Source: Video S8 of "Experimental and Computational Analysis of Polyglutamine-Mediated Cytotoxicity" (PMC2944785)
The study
The authors use live-cell imaging of fluorescent reporters and stochastic computer modelling to study how an expanded polyglutamine protein, the stress kinase p38MAPK, reactive oxygen species, the proteasome and inclusion bodies (large protein aggregates) relate to one another in cultured cells.

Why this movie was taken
It is the p38MAPK-inhibitor condition, to be compared with untreated cells filmed separately. Human U87MG glioblastoma cells were given 20 µM SKF86002 for two hours before transfection with one construct encoding two proteins: HttQ103-YFP, a huntingtin fragment with 103 glutamines (yellow; shows where this protein is in the cell), and mRFPu, a red protein normally degraded quickly by the proteasome, so that more red indicates less proteasome activity. The YFP and RFP channels are merged in a single panel, without brightfield. Widefield fluorescence, 10× objective, fixed exposures, one image every 10 min for about 24 h, starting 24 h after transfection. No clock or scale bar is visible in the frames checked.

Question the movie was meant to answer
With p38MAPK inhibited, how do the distribution of the polyglutamine protein and the level of the red reporter behave over time in individual cells?

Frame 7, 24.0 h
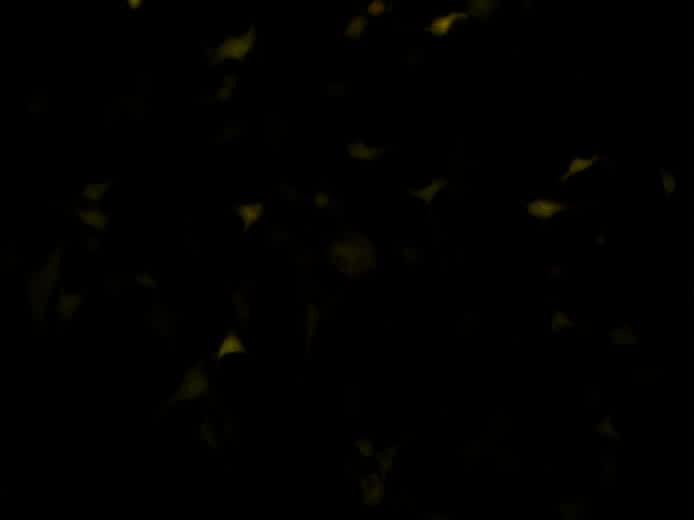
These glioblastoma cells are making an aggregation-prone huntingtin fragment, HttQ103-YFP, which at this first time point is still mostly dispersed through the cell. The YFP signal fills angular, spindle-shaped or tapering cell bodies fairly evenly, with no obvious compact bright focus, although small aggregates could escape a 10× objective. Brightness differs widely between cells, probably because they took up and expressed different amounts of the construct; untransfected neighbours are invisible here.

From other work, expanded polyglutamine misfolds, forms soluble oligomers and, once a stable nucleus arises, can collapse quickly into an inclusion body. Misfolded protein is thought to burden the proteasome and raise reactive oxygen species, which activate p38MAPK and can promote death. SKF86002 blocks p38 activity, so the movie asks whether cells still aggregate the protein, lose proteasome function or die when that stress signal is dampened.

The proteasome readout, mRFPu, is low relative to YFP in most cells, consistent with its continuing destruction. A few cells, including a small triangular one and a rounded one, show relatively more mRFPu, suggesting weaker clearance already. Because expression also affects mRFPu level, its change within each cell will be more telling than this snapshot.

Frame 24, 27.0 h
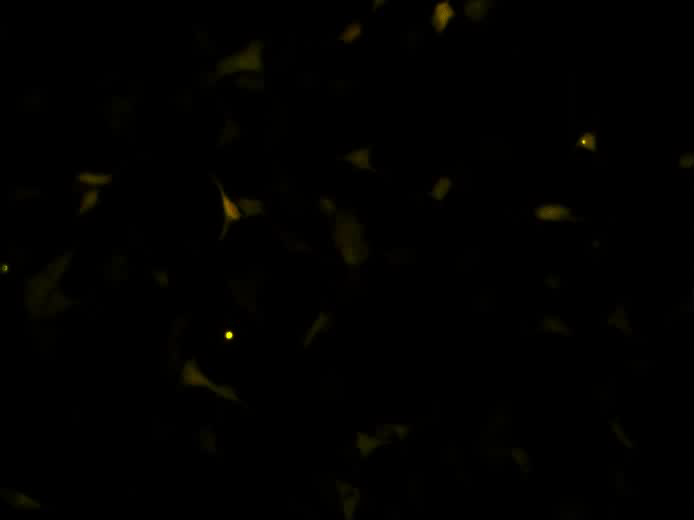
HttQ103-YFP has begun collapsing into inclusion bodies. A compact cell with bright, dispersed YFP at 24 h still looked diffuse at 25.4 h. It held a small focus within a dimmer cell body at 26.0 h, and by 26.5 h almost all visible YFP was in one intense spot. This fits a slow wait for a stable nucleus, then rapid capture of the soluble pool. Because the focus arose inside a still-visible cell, shrinkage by death is a poor explanation, though without brightfield the cell's later health is unknown.

A second cell, also fairly bright, has a new focus at 27.0 h but retains dispersed protein, so it is probably at an earlier stage. Other bright cells remain diffuse, suggesting that concentration favours nucleation but chance sets its timing.

The small triangular cell has stretched out and its mRFPu has risen without a visible inclusion, consistent with weakening proteasome clearance, although greater expression could contribute. Aggregation clearly proceeds with the inhibitor present.

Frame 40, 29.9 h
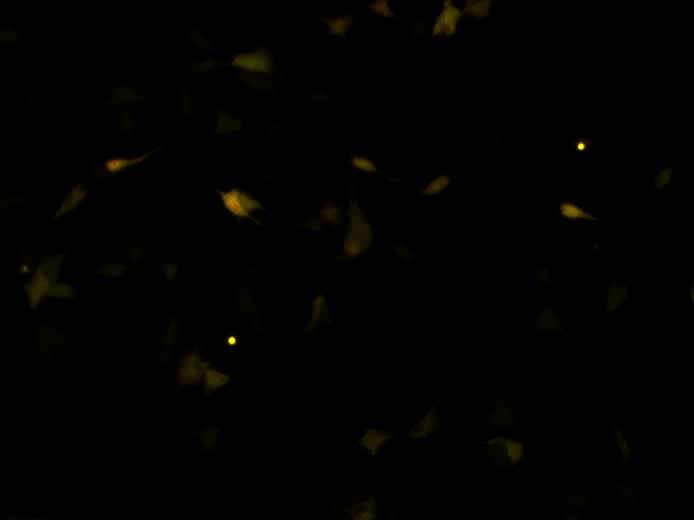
The second nucleated cell has finished the switch: its HttQ103-YFP, split at 27.0 h between a focus and the cell body, is almost all in one bright inclusion by 27.6 h. The remaining soluble protein was therefore captured in about half an hour, supporting the slow-nucleation, fast-growth reading. A faint mRFPu fringe remains around this focus, suggesting that the reporter was not drawn in to the same extent. Both inclusions then persist and shift only slightly, so they are stable over these hours; whether their host cells are healthy cannot be judged.

No other bright cell clearly forms an inclusion. Several instead gain mRFPu while their HttQ103 stays diffuse, most clearly one of the paired spindle cells, which draws into a compact body with a long process. This fits proteasome clearance falling before any visible aggregate, though continued expression or cell compaction could also raise the signal. The formerly triangular cell retracts its arms and moves against its neighbour, still with high mRFPu.

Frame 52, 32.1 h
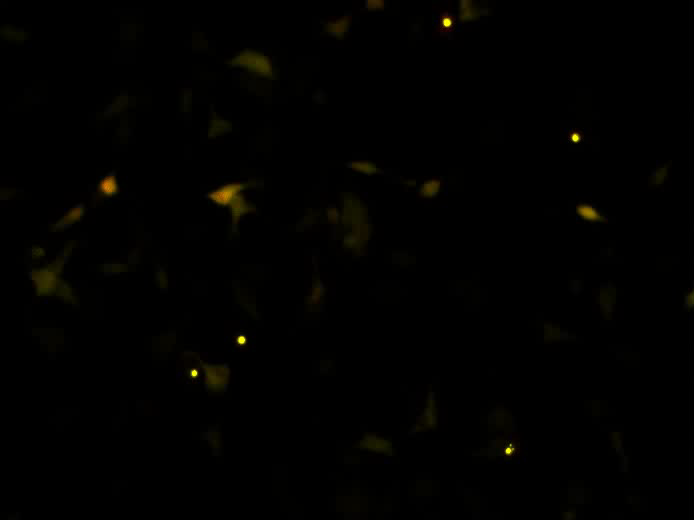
Aggregation is now spreading through the population: three more cells convert dispersed HttQ103-YFP into inclusions, each on its own schedule. In the crescent-shaped cell, a focus appears by 30.3 h and the cell body has largely dimmed by 31.0 h. Tiny satellites beside the main deposit suggest several aggregates nucleated, or fragments not yet merged. The larger of two touching cells shows a speck at 31.3 h that takes most of its soluble pool by 32.1 h, while its neighbour stays diffuse, so the trigger appears to act within single cells. A bright angular cell goes from diffuse at 31.3 h to one inclusion at 31.7 h, leaving a faint mRFPu fringe.

Two of these cells were only moderately bright, whereas brighter, mRFPu-rich cells remain diffuse. That weakens concentration as the main predictor and shows that high mRFPu does not promptly lead to an inclusion. One such cell retracts its long process by 30.3 h and stays compact, possibly from stress, though motility could do the same.

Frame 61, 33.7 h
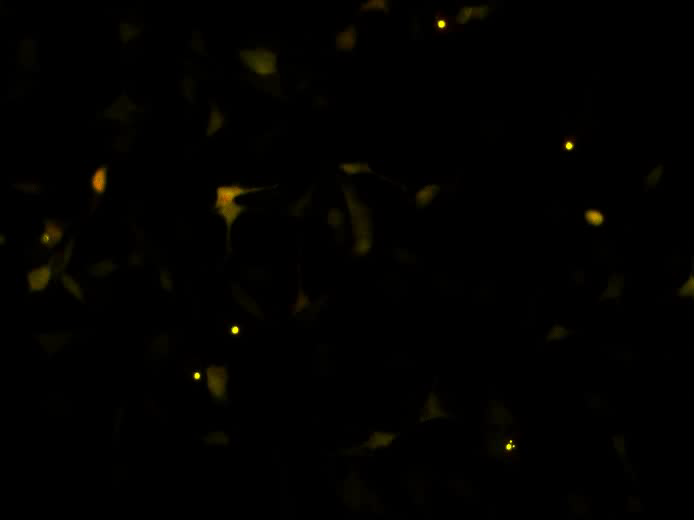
No further cell clearly converts its HttQ103-YFP into an inclusion, so nucleation pauses here while the five existing inclusions persist. The satellites beside the crescent-shaped cell's main deposit remain separate, so any merging must be slow. Small displacements of several inclusions could mean they ride inside moving cells, but that does not establish their hosts' health.

The mRFPu-rich cells still keep their HttQ103 diffuse and remain motile. The formerly triangular cell and its neighbour extend long, thin processes, and the compact cell lengthens again, weakening my earlier suggestion that its retraction reflected stress. A high reporter level is therefore compatible with active shape change for hours.

The other paired spindle cell shortens and meets a faint, ring-like YFP body by 32.6 h. That body lay outside its visible outline at 32.1 h, so it is probably a cell fragment or part of a neighbour, not a new inclusion. A bright tapered cell rounds up by 33.7 h with diffuse YFP, perhaps approaching division or under stress.

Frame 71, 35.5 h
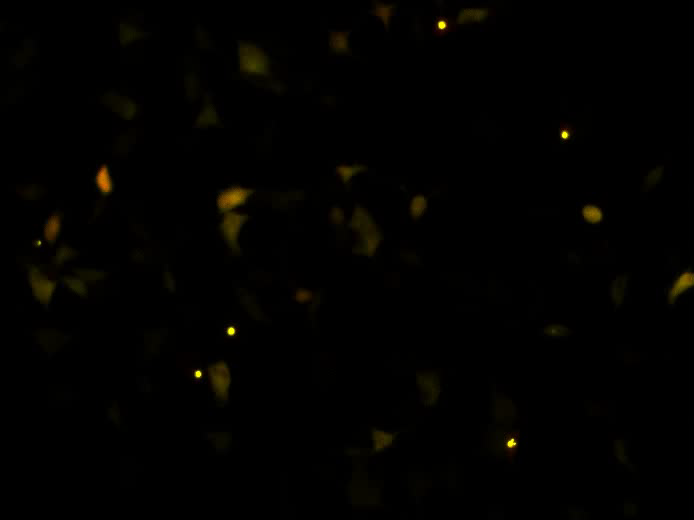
HttQ103-YFP aggregates are consolidating in the crescent-shaped cell: tiny satellites still separate at 33.7 h have drawn against the main deposit, making a lobed cluster by 35.5 h. Active transport or host-cell contraction could bring them together, and contact at this resolution does not prove fusion. The other four inclusions persist. A faint pinpoint in a dim, spindle-shaped cell at 35.5 h may be a sixth beginning; if it grows, even low expressers can nucleate.

The mRFPu-rich cells still show no inclusion. The formerly triangular cell and its neighbour pull in their long processes and part, with mRFPu much stronger in the former, so the two cells differ in reporter clearance or expression. The ring-like YFP body slips away from the spindle cell by 34.6 h while that cell's HttQ103 stays diffuse, supporting an external fragment. The rounded, formerly tapered cell remains compact and undivided, making division less likely, though stress remains unproven.

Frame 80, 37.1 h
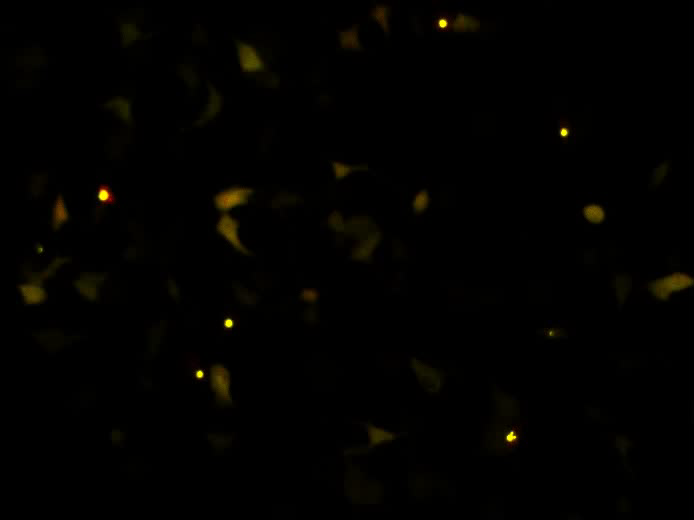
One of the most mRFPu-rich cells, whose HttQ103-YFP was still diffuse at 35.5 h, now nucleates and aggregates it. A focus appears at one edge of its cell body by 35.8 h, dominates by 36.0 h and has taken nearly all visible YFP by 36.2 h. This rapid capture probably reflects a large soluble pool feeding a newly stable nucleus. Removing YFP exposes an mRFPu crescent beside the deposit that persists to 37.1 h, so much of the reporter stays outside the inclusion. It gives no clear sign of quick proteasome recovery, though the fringe does not measure activity directly.

High mRFPu can therefore precede an inclusion, but other reporter-rich cells remain diffuse, so it does not fix the timing. The faint pinpoint in the dim spindle cell persists and sharpens as its cell body dims, supporting a true inclusion that grows more slowly, probably on less soluble protein. The crescent-shaped cell's cluster stays lobed, so contact has not brought complete fusion.

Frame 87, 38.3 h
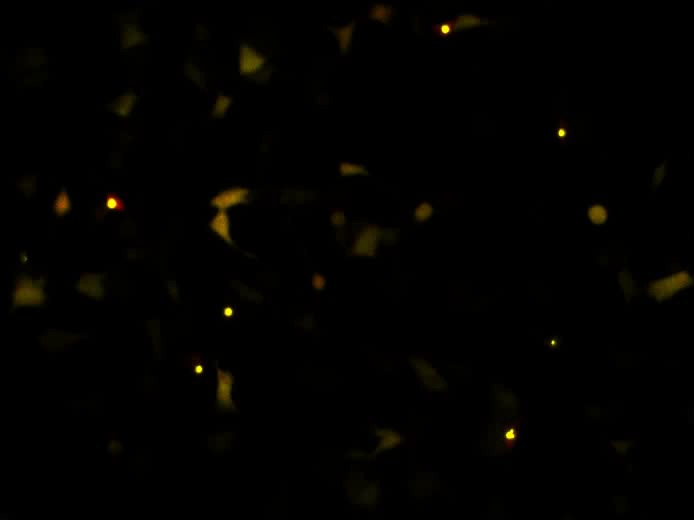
The HttQ103-YFP inclusions are maturing rather than multiplying: no further bright cell clearly nucleates. In the dim spindle cell, the soluble haze still flanking the pinpoint at 37.1 h fades steadily, leaving a tiny, sharp deposit almost alone by 38.3 h. Capture there has taken nearly three hours, against about half an hour in richer cells, supporting growth limited by a small soluble pool. The crescent-shaped cell's cluster becomes less lobed, so its aggregates are packing closer or perhaps slowly fusing.

The latest large inclusion keeps its mRFPu crescent, and a fringe becomes clearer beside an older inclusion next to a diffuse neighbour. Neither shows prompt reporter clearance, although host-cell contraction could concentrate mRFPu without any change in proteasome activity.

Other mRFPu-rich cells remain diffuse while changing shape, one contracting into a teardrop. A bright oval cell, probably the formerly tapered one, becomes nearly circular without dividing or aggregating; stress is possible, but death is not shown.

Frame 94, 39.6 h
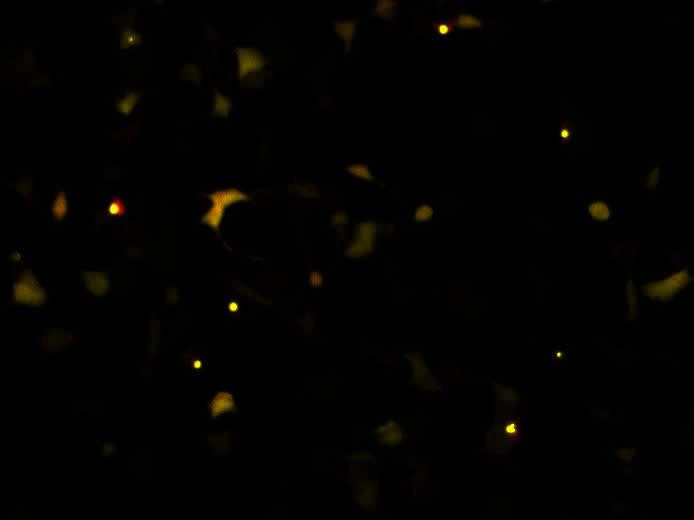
Nucleation resumes: a fairly dim cell near the population's edge, with HttQ103-YFP diffuse until 39.2 h, shows a focus at 39.4 h that is sharper by 39.6 h. Its body still holds dispersed protein, so capture has only begun. This second low expresser to nucleate, while brighter cells stay diffuse, again suggests that abundance alone does not set the timing. A limited soluble pool should make growth slow here, as in the dim spindle cell.

The latest large inclusion keeps its mRFPu crescent, which looks somewhat fuller, so there is still no sign of restored reporter clearance more than three hours after aggregation. The crescent-shaped cell's cluster remains notched, weakening my suggestion of slow fusion.

Cells with diffuse HttQ103 keep remodelling. Two reporter-rich neighbours broaden their contact, and an elongated cell pulls into a compact body by 39.4 h. The nearly circular cell becomes slightly oval again, undivided, which argues against progressive collapse.

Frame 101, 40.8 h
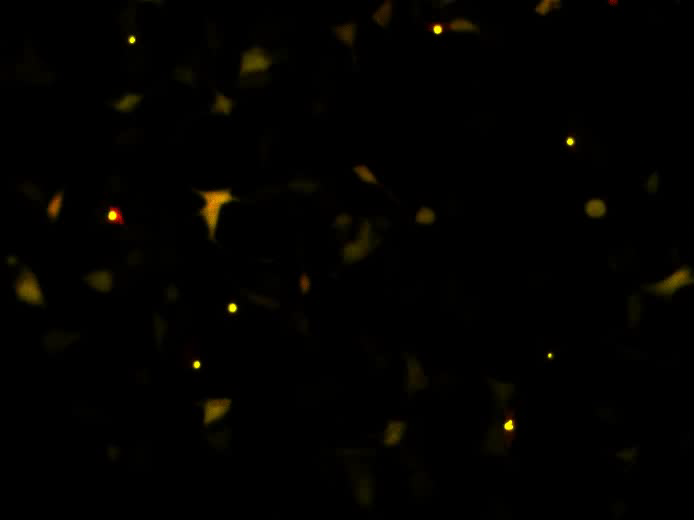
The newly nucleated edge cell quickly finishes converting its HttQ103-YFP: the haze around its focus thins by 39.9 h and is almost gone by 40.1 h, leaving one compact inclusion. Capture took about 40 minutes from first focus, so my prediction of slow growth in this fairly dim cell was wrong. Growth must depend on more than overall brightness, perhaps on cell volume, the number of growing ends or how much protein was already oligomeric.

No other tracked cell clearly nucleates, and the older inclusions persist. The mRFPu crescent beside the large inclusion remains strong but becomes angular and pointed, so the host probably still changes shape while its reporter goes uncleared. An mRFPu-rich body with little visible YFP enters at the field's edge from 40.5 h; an inclusion could lie out of view.

The joined reporter-rich neighbours withdraw their long process and form a T-shaped body, still with diffuse HttQ103. The nearly circular cell rounds again without dividing or aggregating, so its shape fluctuates rather than collapsing steadily.

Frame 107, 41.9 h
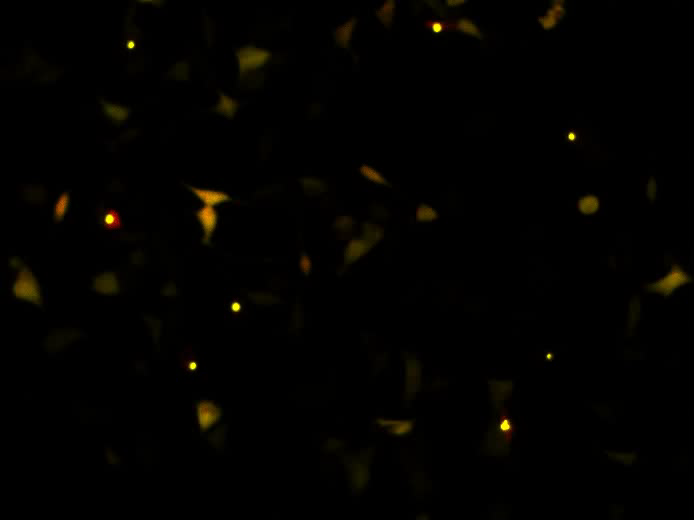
HttQ103-YFP nucleation pauses again: all eight inclusions persist and no diffuse cell gains a clear new focus. With p38 inhibited, susceptible cells still convert only sporadically.

The joined reporter-rich neighbours draw apart, their T-shaped body pinching to a narrow waist by 41.9 h. Both keep diffuse HttQ103 and strong mRFPu, so poor reporter clearance has not stopped them remodelling or forced aggregation.

The mRFPu crescent beside the large inclusion broadens into a rounder patch, probably outlining more of its host's body. The fringe by the inclusion next to a diffuse neighbour also extends to both sides, suggesting that this host too still holds uncleared reporter and is spreading or elongating.

A reporter-rich cell at the population's edge shows a lumpy, lobed outline from about 41.2 h as more of it enters view. This could be blebbing in a stressed or dying cell, but ruffling or overlapping cells remain possible. An angular cell compacts and brightens centrally by 41.9 h, more like thickening than a discrete inclusion.

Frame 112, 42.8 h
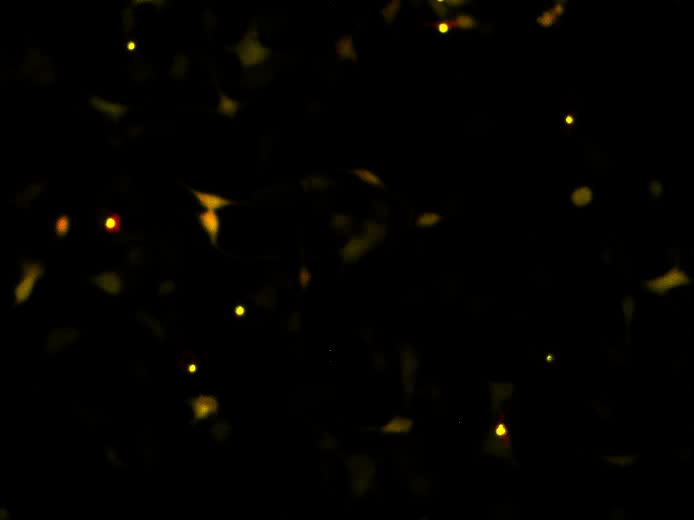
HttQ103-YFP aggregation stays paused among the cells already in view: all eight inclusions persist and no diffuse cell gains a clear focus. A ninth bright deposit appears at the field's edge from 42.6 h, but it may have been carried in, so it cannot be counted as a new nucleation. The inclusion nearest the nearly circular cell and that cell travel in the same direction, the inclusion only slightly faster, so both are probably carried by migrating or spreading cells, though the inclusion's host is not visible. The nearly circular cell itself tightens and brightens briefly at 42.4 h, then widens again by 42.6 h, probably a short contraction.

The mRFPu patch beside the large inclusion persists, now nearly seven hours after aggregation, with no sign of restored clearance.

Among cells with diffuse HttQ103, a spindle-shaped, mRFPu-rich one shortens abruptly into a small oval at 42.8 h, from retraction or stress. A broad cell narrows and elongates. The joined neighbours remain linked at their waist, so my earlier "draw apart" overstated their separation. The angular cell that had brightened centrally spreads more evenly, supporting thickening rather than an early inclusion.

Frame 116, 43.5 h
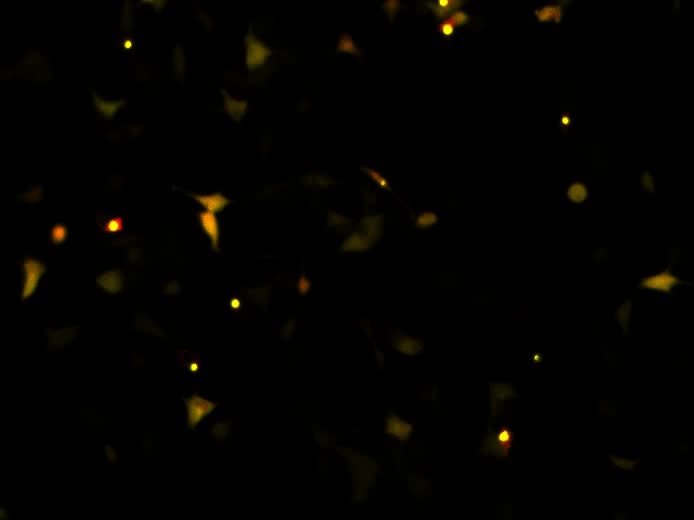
Nucleation resumes in a slender, mRFPu-rich cell. Its HttQ103-YFP is still diffuse at 43.0 h, a focus appears toward one end of the cell by 43.2 h, and it is sharper at 43.5 h. Mixed YFP and mRFPu signal still fills the rest of the body, so capture has only begun. The cell also narrows as the focus emerges. Thinning could concentrate the signal, but a spot this discrete is better explained by an aggregate. This is the second clearly reporter-rich cell to convert, so weak clearance can precede aggregation, while the joined neighbours stay diffuse with similarly strong mRFPu.

The deposit at the field's edge moves further into view within or over a dispersed YFP haze. Its host may still be capturing soluble protein, although an overlapping cell could supply the haze. The mRFPu beside the large inclusion persists. A compact reporter-rich cell rounds up, from stress or ordinary retraction, and the lumpy edge cell stays ragged without clear fragmentation.

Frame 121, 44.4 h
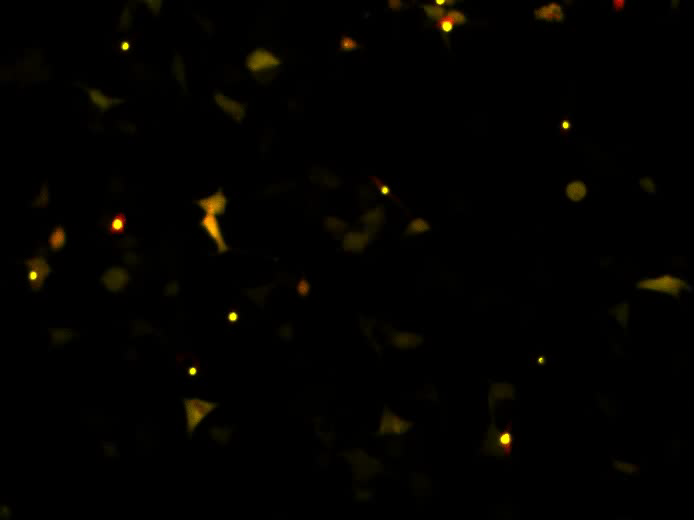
Nucleation continues: an elongated, fairly bright cell near the reporter-rich compact cell converts its HttQ103-YFP. Its signal is diffuse at 43.7 h, a faint speck appears within the body at 43.9 h, and the focus strengthens through 44.4 h as the surrounding YFP dims. Mixed YFP and mRFPu signal remains in the body, so capture is unfinished. Because the cell is broad and its body fades while the spot brightens, redistribution into an aggregate explains this better than thickening does.

The slender cell nears completion about an hour after its first focus. Its HttQ103 is now mostly in one inclusion, leaving mRFPu in thin tails on both sides. The reporter again stays largely outside the deposit, with no sign of prompt clearance.

The compact reporter-rich cell lengthens into an oval, favouring ordinary retraction over progressive collapse as the cause of its earlier rounding. The joined neighbours remodel, still linked and free of inclusions, so strong mRFPu still does not predict when a cell aggregates.

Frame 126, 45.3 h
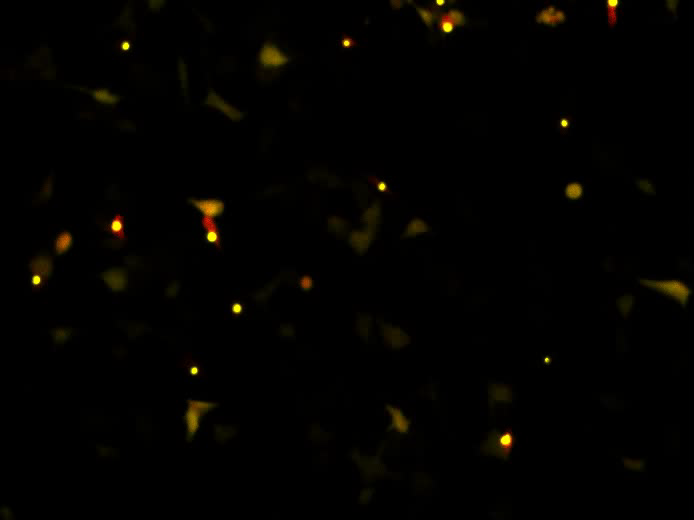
One of the joined, mRFPu-rich neighbours finally collapses its HttQ103-YFP into an inclusion, unusually fast. The cell is diffuse at 44.8 h, shows a focus at 45.0 h, and by 45.1 h nearly all visible YFP is in one deposit, leaving mRFPu along its body. Its long diffuse phase then abrupt capture fits a rare nucleation event releasing a large soluble pool, perhaps already partly oligomeric. The touching partner stays diffuse, again showing no immediate spread by contact.

A small reporter-rich cell also converts: a focus sharpens from 44.6 h while its surrounding YFP shrinks away, leaving a slight mRFPu fringe by 45.3 h. The mRFPu-rich body at the field's edge now brings an inclusion into view, supporting my earlier guess that one was hidden; when it formed is unknown.

Several reporter-rich cells have now aggregated, so high mRFPu often precedes inclusions without timing them. The slender cell's mRFPu tails shorten, from retraction or fading. The nearly circular cell tightens, still without an inclusion.

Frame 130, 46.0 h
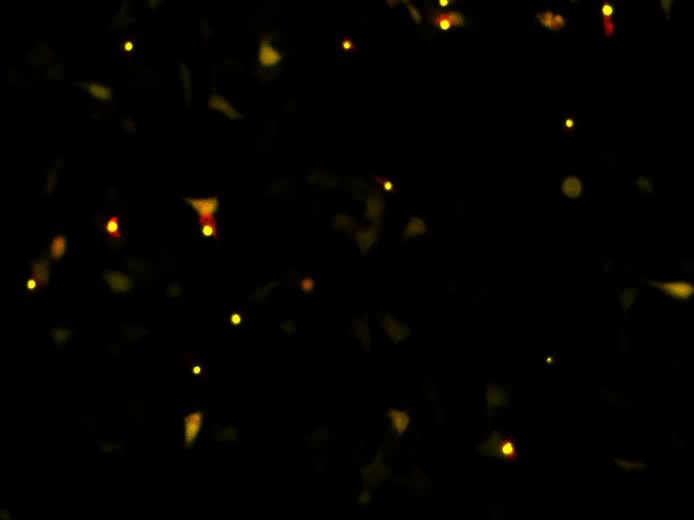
HttQ103-YFP nucleation pauses again: no diffuse cell gains a clear focus, and the existing inclusions persist. In the joined pair, the newly converted cell shortens and broadens, carrying its inclusion toward its partner. Its mRFPu stays strong around the deposit about an hour after aggregation, so reporter clearance shows no prompt recovery, while the partner keeps its HttQ103 diffuse despite continued contact.

The nearly circular cell relaxes again after tightening: from 45.3 h its outline widens, covering about a third more area by 46.0 h, and its YFP dims, without an inclusion. Summed over the whole cell, YFP falls by less than a tenth and only returns to its level before the cell tightened, so the protein is spread over a wider footprint rather than leaking through a damaged membrane. A cell that contracts and relaxes fits this better than early death, although a change in its height or focus could contribute.

An L-shaped cell withdraws its side arm by 45.5 h and becomes a compact wedge, still with diffuse HttQ103, probably through ordinary retraction.

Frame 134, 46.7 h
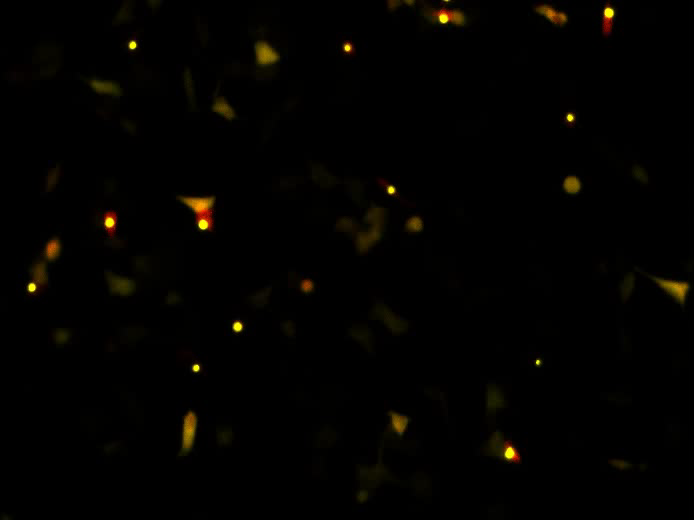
HttQ103-YFP nucleation stays paused: no diffuse cell gains a clear focus, and the existing inclusions persist. Several of their hosts still move or change shape. The tiny deposit in the dim spindle cell is carried steadily along, probably by migration, though its host is now almost invisible. The slender cell again shows thin mRFPu tails on both sides of its inclusion, so their earlier shortening was more likely retraction than fading, and the reporter remains uncleared about three hours after aggregation.

The nearly circular cell tightens and brightens again at 46.4 h, keeping nearly all its YFP. This is its fourth such tightening since 42.4 h, each about 1.3 to 1.4 h after the last. Nearby diffuse cells do not brighten in step, so a change of focus across the whole field is unlikely; repeated contraction or volume change of this one cell is the better guess.

Cells with diffuse HttQ103 also remodel: the wedge-shaped cell narrows into a rod, a tapered cell spreads into a triangle with a long process, and a small tailed cell rounds up by 46.7 h, from retraction or stress. The unconverted partner of the joined pair still has no inclusion, over 1.5 hours after its neighbour aggregated.

